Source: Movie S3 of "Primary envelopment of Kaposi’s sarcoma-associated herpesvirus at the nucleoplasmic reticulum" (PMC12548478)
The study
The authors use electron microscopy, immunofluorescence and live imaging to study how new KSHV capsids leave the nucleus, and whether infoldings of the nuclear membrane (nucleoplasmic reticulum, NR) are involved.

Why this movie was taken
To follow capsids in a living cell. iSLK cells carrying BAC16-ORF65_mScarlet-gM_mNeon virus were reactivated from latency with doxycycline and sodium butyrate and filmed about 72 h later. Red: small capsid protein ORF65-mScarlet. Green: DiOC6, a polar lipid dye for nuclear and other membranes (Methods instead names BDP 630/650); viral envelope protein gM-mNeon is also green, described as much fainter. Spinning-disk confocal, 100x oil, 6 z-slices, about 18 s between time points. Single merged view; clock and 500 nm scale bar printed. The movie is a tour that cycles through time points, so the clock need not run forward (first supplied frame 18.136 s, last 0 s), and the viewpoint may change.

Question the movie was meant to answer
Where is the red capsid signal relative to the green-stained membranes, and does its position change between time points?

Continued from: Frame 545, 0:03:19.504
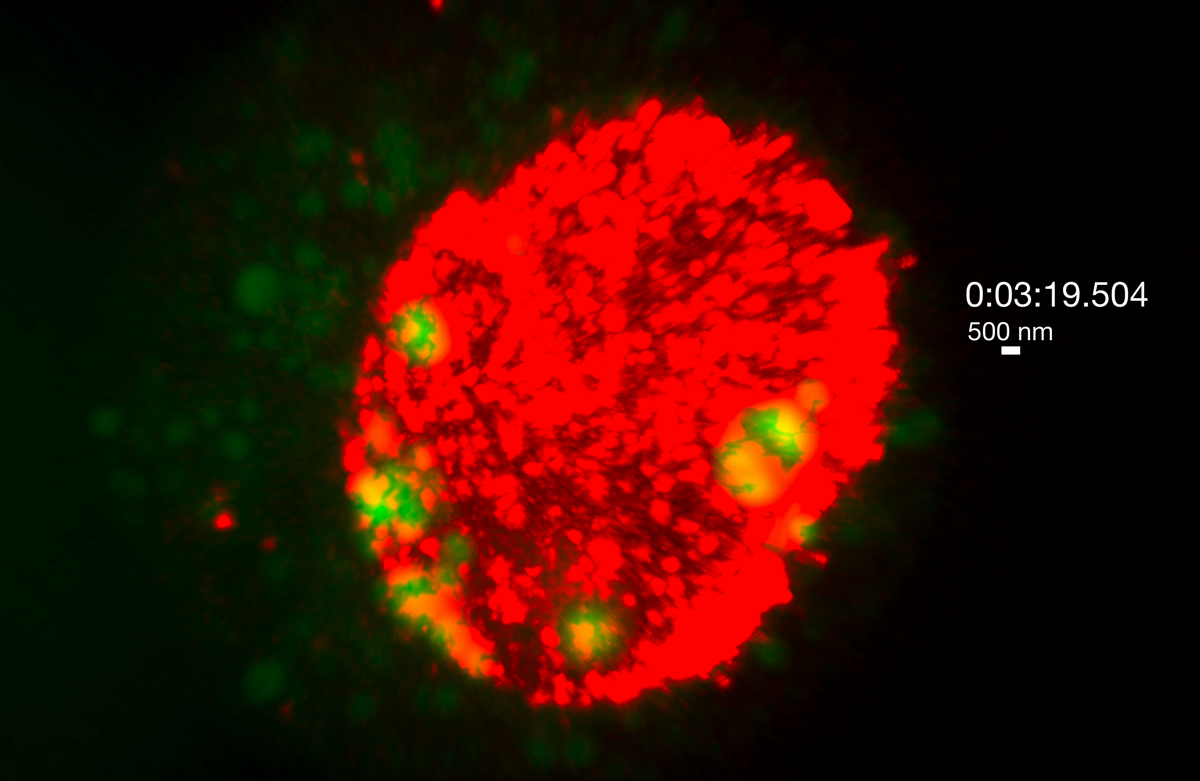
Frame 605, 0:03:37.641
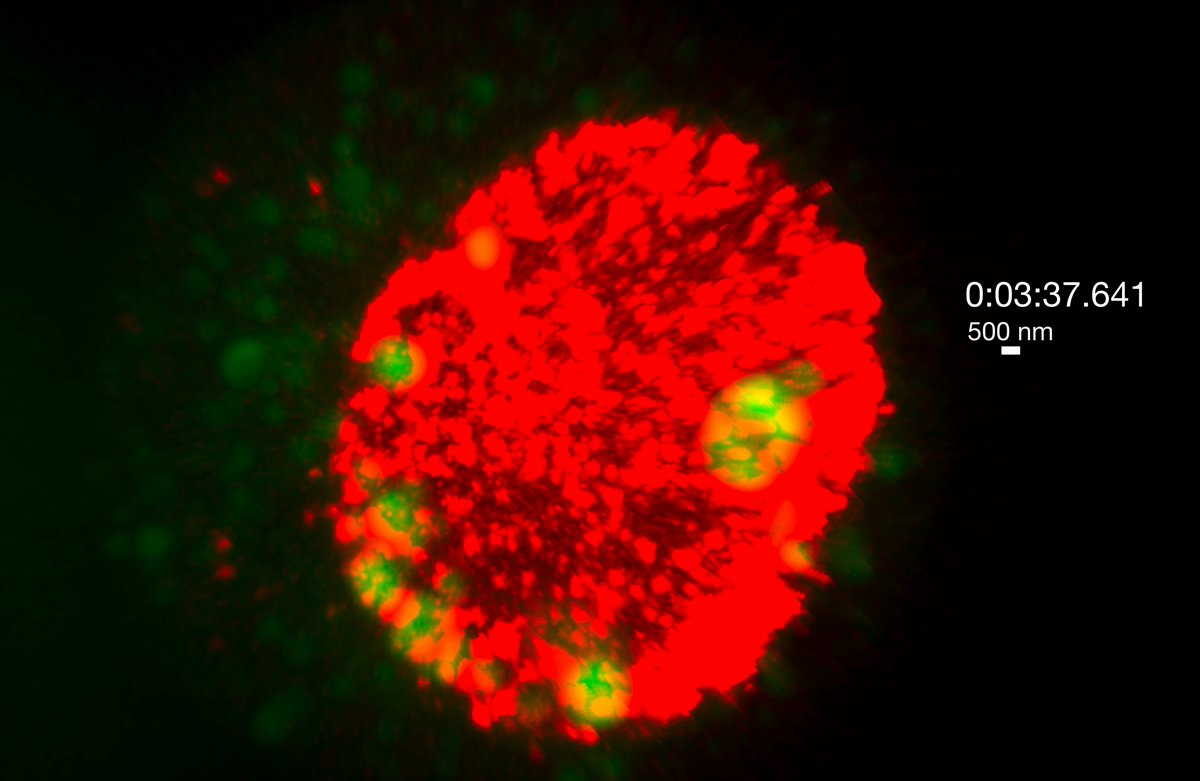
The deep candidate infolding in this nucleus fills out again without gaining capsid signal, its two lobes merging into one rounded area about 3 µm across. Its dye-stained area rises from about 6 to over 7 µm², while the area overlapped by ORF65 stays near 4 µm², so overlap falls from roughly two-thirds to half and is broken by dye streaks. The small overlap spot beside it has become mainly dye. The earlier branched-fold reading is therefore weaker: the lobes may have been uneven capsid overlap on a single pocket, or on a membrane body above or below the nucleus.

The shared gain in overlap does not continue. The lower and upper patches have changed from capsid-positive to dye-rich centres with overlap at their edges, so capsids probably moved around them as well as any tilt. The lower patch shifts about 1.5 µm, now reaching the rim, while the deep site moves slightly the opposite way, again suggesting rolling or a changed view.

ORF65 spots appear just outside the flank, and a vertical pair lies farther out, but no crossing is seen.

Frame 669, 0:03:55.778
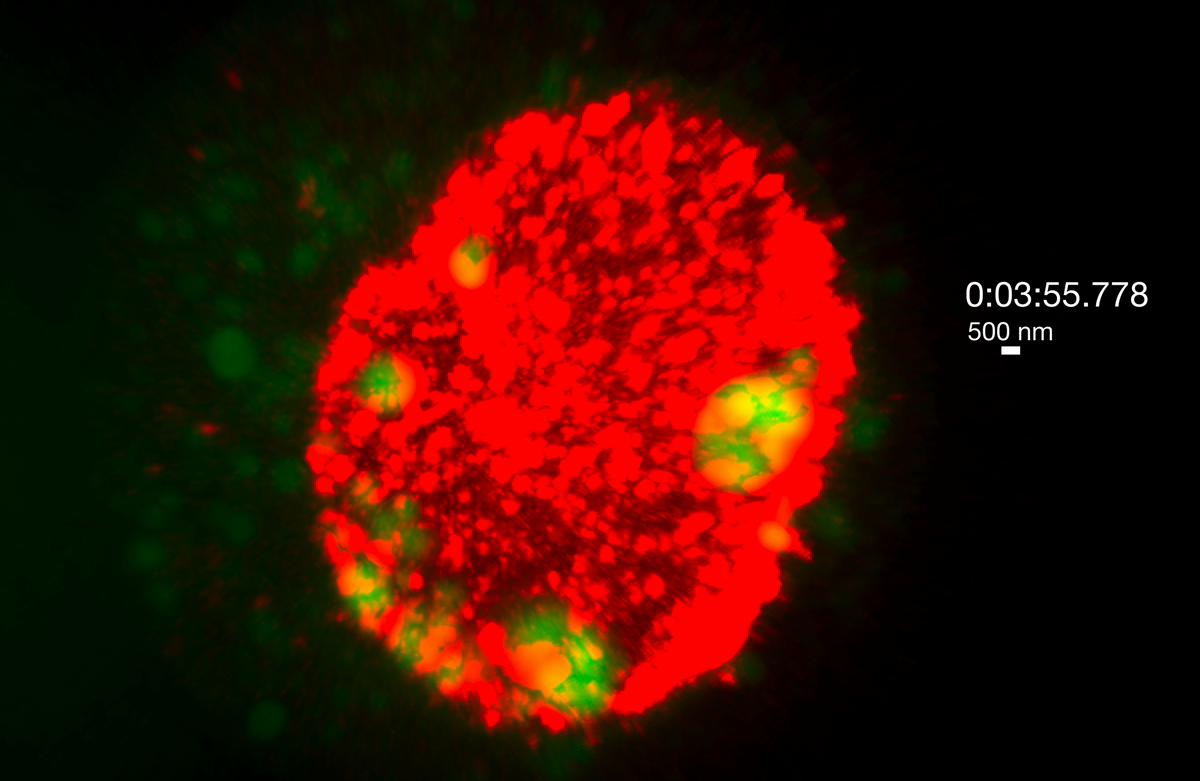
Capsid signal again redistributes around lasting membrane in this nucleus, with the biggest change at the lower patch. It grows in 18 s from about 2 to nearly 3 µm across, and its dye-rich centre gives way to a large ORF65 clump on the inward side, with dye exposed toward the rim. Capsids may have gathered against or in front of the membrane. However, the patch also moves about 1 µm against the counterclockwise swing of the other landmarks, so a membrane body at another depth turning into view explains its growth better than new membrane.

The deep candidate infolding keeps its place, size and rounded outline, while the dye streaks through it regroup and leave fewer, larger overlap areas. That favours one lasting pocket with capsids shifting around, above or below it. A small overlap spot returns within the dye beside it.

In the cytoplasm, the vertical ORF65 pair is gone and a brighter spot appears nearer the upper patch; its origin was not captured, and no crossing is seen.

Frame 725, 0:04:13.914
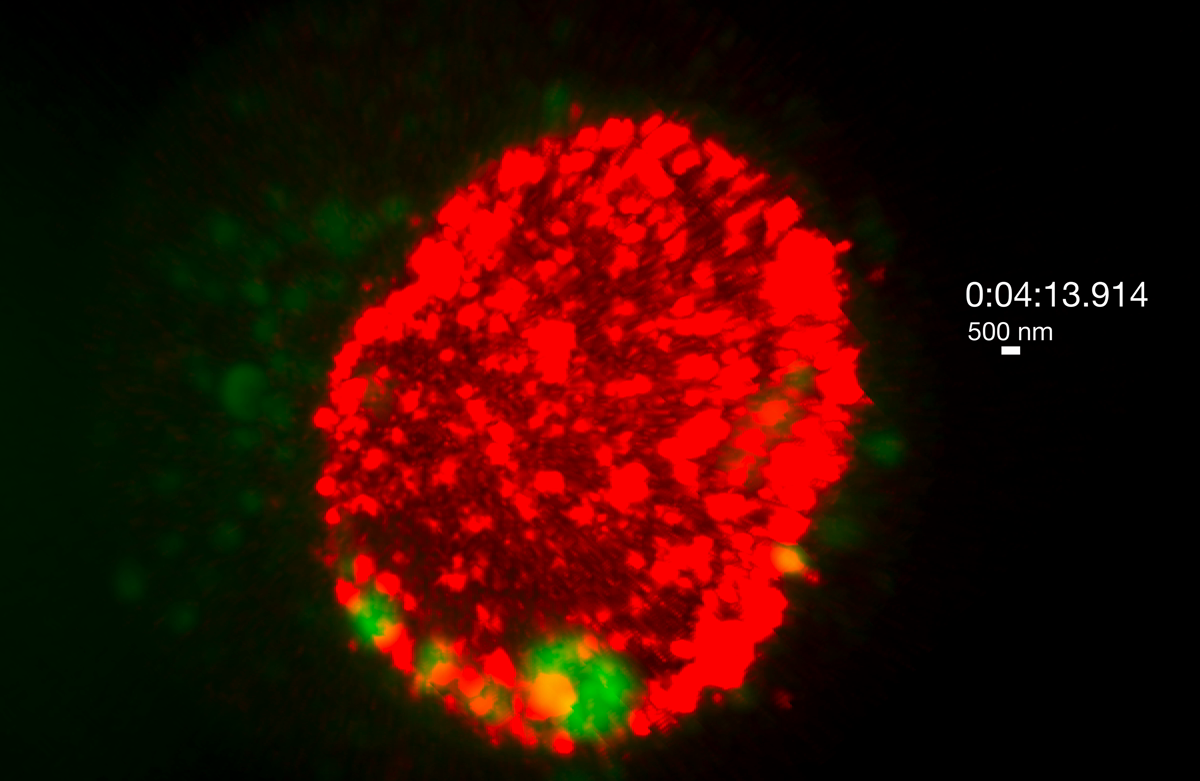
The nucleus loses most of its visible interior membrane sites within 18 s, and probably because different depths are now in view rather than because the folds have disassembled. The deep candidate infolding fades from a bright 3 µm body to faint dye streaks among ORF65 clumps, the upper patch is reduced to a faint trace and its neighbour at the upper rim is lost. In the upper interior the densest ORF65 roughly halves, while the region near the lower flank, already sparse, hardly changes; most cytoplasmic spots vanish too, apart from a few close to the envelope. Mass capsid exit would not remove membrane too, and uniform bleaching would not spare the rim sites. My earlier reading of the deep site as one lasting pocket inside the nucleus is weakened, since it could be membrane above or below.

The lower patch, the flank patches nearest it and the lower-rim spot remain, shifted by about 1 µm along with cytoplasmic vesicles. At the lower patch, a smaller ORF65 clump stays at one side and more dye is exposed, so this capsid–membrane association lasts over two time points. No capsid is seen crossing.

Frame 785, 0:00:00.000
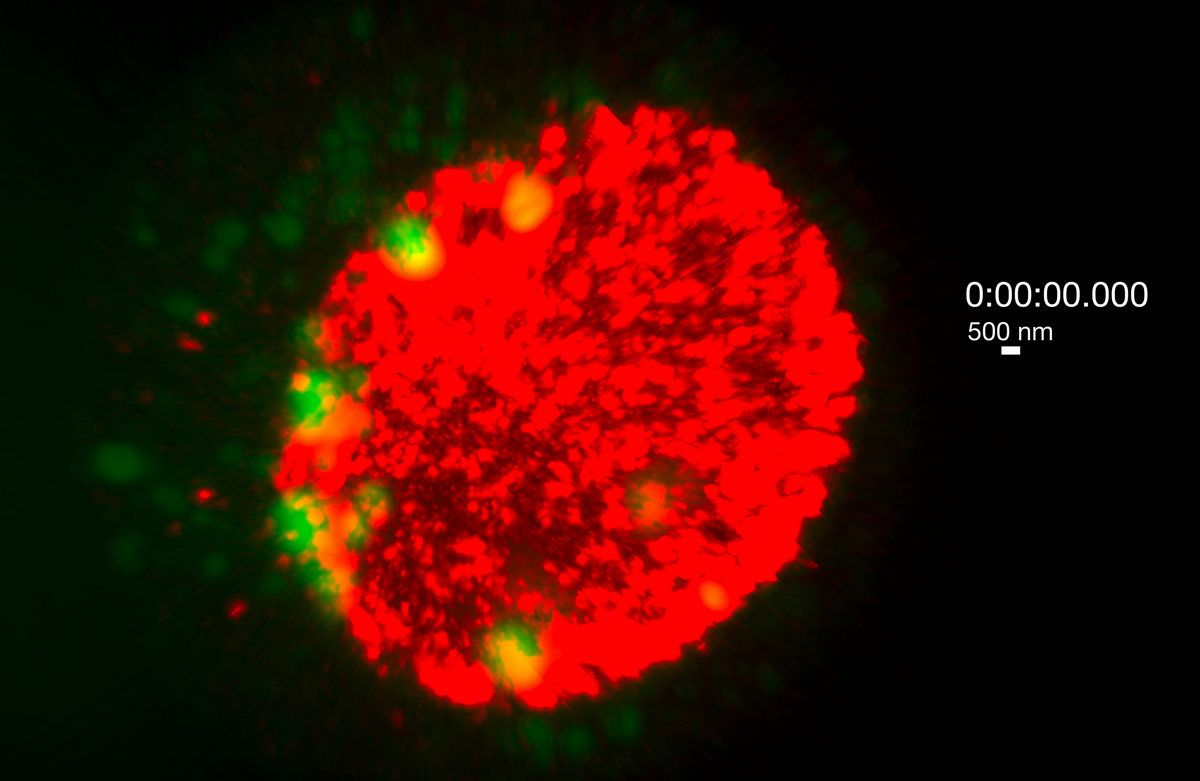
The clock has returned to zero, so this is the nucleus at the start of filming, and its denser capsid signal and restored membrane sites are not a recovery. Read forward over about four minutes, the flank patches and lower-rim spot rotate together by roughly 15–25°, and the upper patches swing farther, by up to about 35°, before being lost from view; such unequal turning fits rolling or tilt as well as rotation. Interior ORF65 does not thin steadily: it is as dense at 3:55 as here and drops only in the last 18 s, together with several membrane sites. A depth change therefore explains the loss better than bleaching or gradual capsid exit.

Capsid–membrane overlap already exists along the flank and at the upper patches. At the lower patch, under 2 µm wide here and about 3 µm at the end, ORF65 overlaps the rim-facing side with dye exposed inward. A faint dye area deeper inside has capsid signal over its middle, and may be the later candidate infolding, so that site probably did not form during filming.

ORF65 spots already lie in the cytoplasm, so those seen later need not be fresh exits. The movie supports changing capsid–membrane association. Its best exit candidate is the group of faint spots at the lower flank body between 18 and 36 s, but no single capsid is followed across the envelope.

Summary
In this reactivated iSLK cell, the nucleus is a capsid factory: herpesvirus capsids assemble inside and, as known from other work, leave by budding through the inner nuclear membrane. Infoldings could bring that membrane deeper inside. From 0 s, ORF65 fills the nucleus and overlaps rounded dye-stained bodies along one flank and near the rim. Many persist while interior capsid clumps reshuffle between 18 s time points. The best exit candidate is at the lower flank body: at 0:18 three faint ORF65 spots touch its cytoplasmic edge, and at 0:36 three similar spots lie about 1 µm farther out. At the lower patch, ORF65 overlap lies toward the rim at 0 s, covers the middle at 1:12, nearly disappears by 2:43 and lies around a dye-rich centre at 3:37. A faint deeper site at 0 s enlarges step by step from 2:43 to a capsid-associated body about 3 µm across at 3:55, then mostly fades at 4:13. Dense interior ORF65 and several other membrane sites drop in that same step, so a depth change is the likely cause. Most nuclear landmarks turn by roughly 15–25° and the upper patches by up to about 35°, so not every change is capsid movement. A few ORF65 spots occupy the cytoplasm throughout.

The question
The movie answers partly. Capsid signal lies throughout the nucleus, and around, beside or overlapping stained membrane, as at 0 s along the flank and upper rim and at 3:37 in the deep body. Its position relative to membrane does change: compare the lower flank body at 0:18 and 0:36, where spots at the cytoplasmic edge are followed by spots free in the cytoplasm, and the lower patch at 1:12, 2:43 and 3:37. The first fits capsids leaving through an infolding, but 18 s gaps do not show that the spots are the same particles. Cell motion, tilt and depth changes probably explain some of the rest. In a merged, saturated view, the frames cannot show whether capsids are inside an infolding, against its wall, or above or below it. Dim dye is lost under dense ORF65 and no envelope outline is visible, so they cannot prove that the bodies are infoldings joined to the envelope, separate dye from gM-mNeon, or follow one capsid through egress.

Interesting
Membrane bodies cluster on the flank facing most visible cytoplasmic vesicles and ORF65 spots, where the exit candidate also lies. Egress membrane could be polarized toward an assembly site such as the Golgi. I am moderately sure of the arrangement, but not the cause, since only one cell is shown. Staining Golgi, centrosome and lamin in many cells, with and without nocodazole, would test it.

Capsid signal stays sparse near the lower flank throughout, with about a quarter to two-fifths as much dense ORF65 as the opposite interior until 3:55. Chromatin, a nucleolus or a replication compartment might exclude capsids; in HSV-1 nuclei, chromatin slows and restricts them [PMC8673650]. Depth could contribute. I am fairly sure it persists, but unsure why. DNA, nucleolar and viral replication-protein markers with full z-stacks would tell.

A small ORF65 group in the cytoplasm can be matched from 0:18 to about 3:37, roughly 3–4 µm outside the nucleus, while turning about 25° around it. Capsids there may share a membrane or be held in place; confidence is moderate, because its spots brighten and fade. Faster imaging with Golgi and microtubule markers would tell.

